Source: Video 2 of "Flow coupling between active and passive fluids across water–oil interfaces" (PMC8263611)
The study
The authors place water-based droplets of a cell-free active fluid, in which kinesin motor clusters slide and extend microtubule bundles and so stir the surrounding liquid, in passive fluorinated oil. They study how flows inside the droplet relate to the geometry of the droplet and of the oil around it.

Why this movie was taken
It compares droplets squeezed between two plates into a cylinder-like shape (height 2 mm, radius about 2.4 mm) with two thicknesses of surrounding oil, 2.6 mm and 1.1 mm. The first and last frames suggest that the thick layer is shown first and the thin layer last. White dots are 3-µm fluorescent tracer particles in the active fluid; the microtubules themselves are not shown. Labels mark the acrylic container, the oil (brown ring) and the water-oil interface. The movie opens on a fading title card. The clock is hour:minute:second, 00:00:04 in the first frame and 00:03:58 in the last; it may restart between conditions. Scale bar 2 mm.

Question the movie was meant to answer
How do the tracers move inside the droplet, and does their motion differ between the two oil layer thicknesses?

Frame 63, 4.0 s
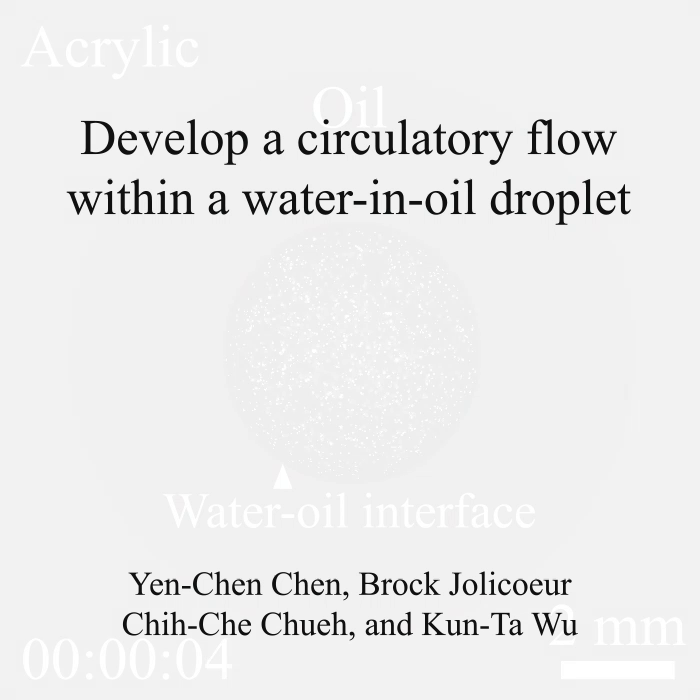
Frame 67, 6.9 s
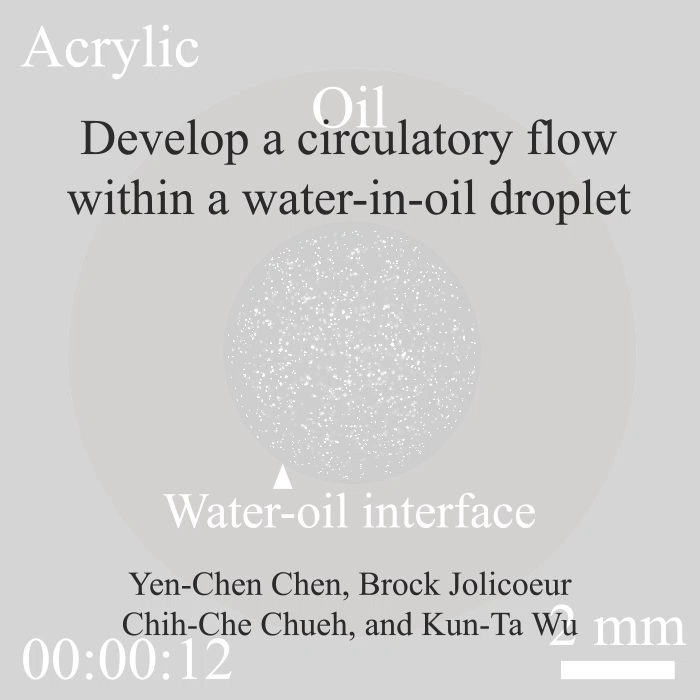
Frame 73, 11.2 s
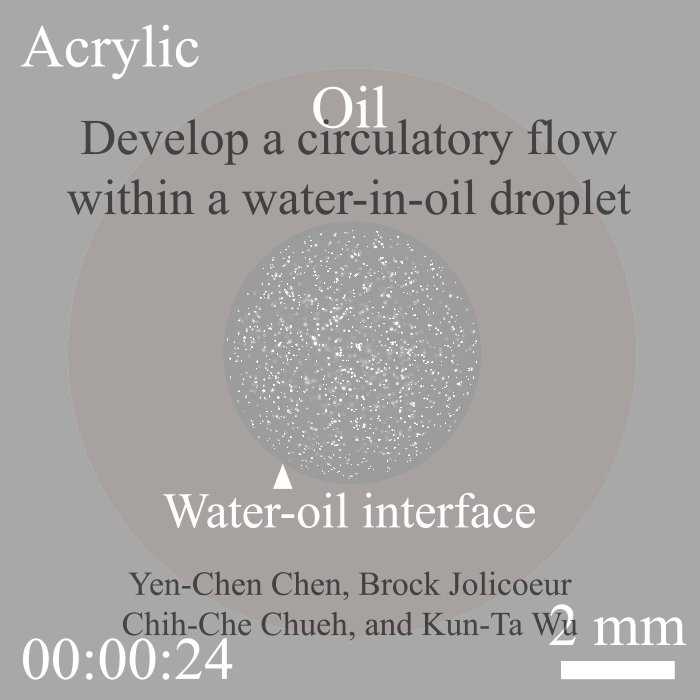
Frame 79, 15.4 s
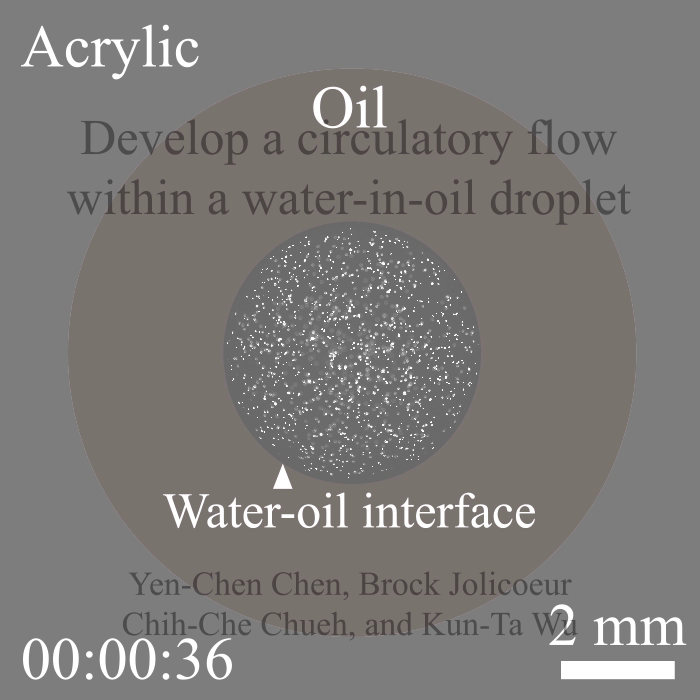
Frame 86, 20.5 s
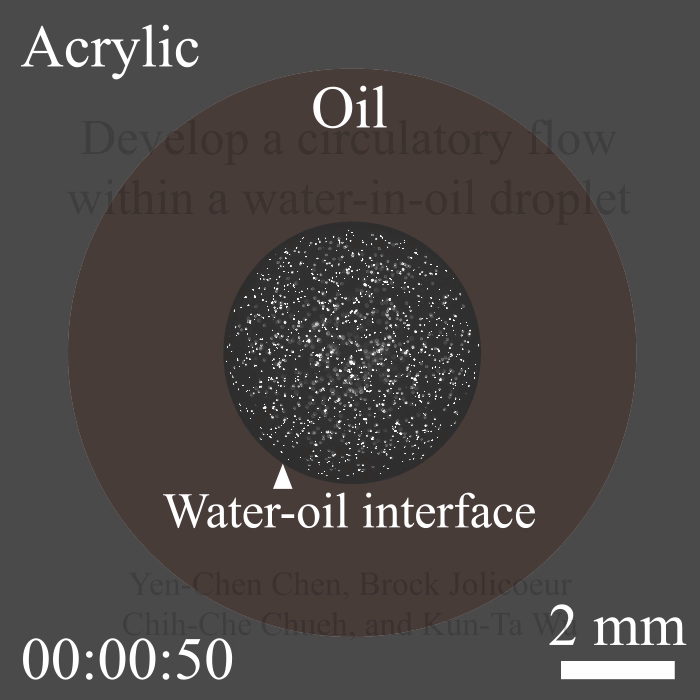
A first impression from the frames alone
Extra drag from the nearer acrylic looks too small to abolish the circulation. The plates are 2 mm apart. If they hold the oil still, sideways oil flow should decay within about 0.6 mm of the interface (gap divided by pi). Acrylic at 1.1 mm would then raise interfacial drag by only about 7% relative to 2.6 mm, yet shared rotation falls from 7-8 µm/s to about 1 or less. Either the active fluid sits close to a threshold between rotating and disordered states, or oil thickness acts in another way: through three-dimensional oil flow, interface curvature or surfactant, for example. An uncontrolled difference in age or aspect ratio is also possible, since the droplets measure about 2.3 and 2.4 mm in radius. In related confined microtubule fluids, coherent flow depends on the shape of the confinement.

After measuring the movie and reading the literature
Nearer wall's drag cannot explain lost droplet rotation
In this movie one droplet of self-stirring protein fluid rotates as a whole in thick oil and another in thin oil does not, although by calculation the nearer wall adds only about 4-8% to the drag on steady rotation; the paper's own data already speak against simple drag, because rotation returns when the oil is thinner still.

A water droplet filled with kinesin-driven microtubule bundles can stir itself into one droplet-wide rotation. The mechanism by which oil thickness controls this is untested, here and in the paper: no hysteresis test and no experimental change of oil viscosity. What can be checked is whether the nearer wall brakes the rotation enough.

The contrast is real but rests on one droplet against one. In about 2.7 mm of oil, tracers circulate at a mean 6.2 um/s; in about 1.05 mm the mean is within 1 um/s of zero at every radius, while tracers still move at 5.5 um/s. Order parameters are -0.58 and 0.02. The radii differ, 2.28 and 2.45 mm.

The brake estimate holds as arithmetic: 4-8% more interfacial stress between fixed plates, but 45% without plates. The oil in this movie is a painted ring.

Supplementary Video 3 removes the size difference: one droplet, fixed radius, oil thickened then thinned. All 8 late thick-oil blocks share one sense of motion. Just after thinning that sense persists. Against a clean switch, the late thin phase then shows the opposite sense in 3 of 3 blocks at half the strength, and one block before thickening is as strong as rotation. Only half the droplet is visible, and the same half-view measure on the non-rotating droplet also gives one large block, so I cannot tell weak rotation from slow chaotic wandering. The authors' order parameter shows the switch both ways (Fig 8c).

The paper answers most of the question. At the same shape, rotation is strong at 2.6 mm, absent at 1.1 mm and strong again at 0.34 mm, where wall drag must be greater (Fig 3a). Its simulation does the same. Oil tracers in two 1-mm-high droplets show no net oil rotation. Passive simulated shear stress is nearly independent of thickness, and more viscous oil restores simulated rotation in thin oil.

So simple drag is very unlikely (0.05), mostly on the authors' evidence. The best reading, inferred at 0.55, is a fluid near a boundary between flow states, with thickness acting through irregular and vertical flow and through bundle order at the interface. That order is mostly lost in thin oil, though a thin rim remains (Fig 4). The simulation also disagrees with experiment above 5.6 mm, and ceiling shape may contribute. Hysteresis has precedent in simulated active nematics without oil.

The reader was right to doubt drag, but the substance is already in the paper. Only the explicit percentage is added.

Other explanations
1. Extra wall drag alone, 0.05. For: right sign from 2.6 to 1.1 mm; up to 45% without plate friction. Against: rotation returns at 0.34 mm; passive simulated stress 'nearly independent' of thickness; viscous oil helps. 
2. Age, batch or aspect ratio of the two droplets, 0.15 as main cause in this movie. For: radii differ (2.28, 2.45 mm) and at h=1 mm COP falls near r 2.4 (Fig 2). Against: COP over 3 h for each (Fig 1d); one droplet of fixed radius switched both ways (Fig 8c), n=1. My own Video 3 measure supports the switch on but only partly the switch off. 
3. Ceiling shape changing with chamber size, 0.1. For: strongly curved domes suppress rotation (Fig S3); domes are trimmed or extended with chamber size. Against: Fig S6 draws a similar ceiling above each droplet; Video 3 is described as moving only the blade. 
4. Surfactant or interface curvature, 0.1. Experimentally untested; simulated tension has no effect with a fixed interface. 
5. Frame or display artefact, below 0.02: no repeated live frames; reversal flips and shuffling removes the Video 3 signal. 
Rivals may combine.

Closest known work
Nearest opened: PMC8263611 (source): same effect, thickness sweep, oil tracers and passive-stress calculation; differs only in not stating that drag is too small. PMC12708656 (opened, passages): simulated unbounded active nematics jump between laminar and chaotic flow with bistability and hysteresis, and contrast this with a continuous transition in channels; no oil layer, so a parallel only. Abstracts only: PMC8452819 (simulated circulation of trapped microtubules), PMC10133263 (vortex flow in microtubule-kinesin droplets, water/water), PMC8791053 (friction screens active nematic flow). Five searches of open titles and abstracts found no other paper on outer-oil thickness. Left as new: only the explicit 4-8% estimate and the statement that it is too small; no new observation.

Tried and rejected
First velocity run had a wrong scale (0.0131 mm/px); corrected to 2/114 mm/px. Argmax correlation in Video 3 was noisy and crashed on a missing even frame; replaced by a velocity-grid measure with bootstrap, reversed and shuffled controls, then by block and main-movie controls. My earlier statement that thin oil has no steady sense in Video 3 is withdrawn: the late thin phase has one, at about half the thick strength. Its centroids are biased; only signs and relative sizes are used. Early thick segment (9 pairs, just after widening) still has the opposite sign, +0.0122, as expected for slow onset (authors: about 30 min) but counted. Blade detector gave 0.31 mm in some frames because it hit a text label; usable values 2.28 mm thick, 0.93-0.98 mm thin, below the stated 2.6 and 1.2 mm, reason not established. Video 4 not used: height and radius change together.

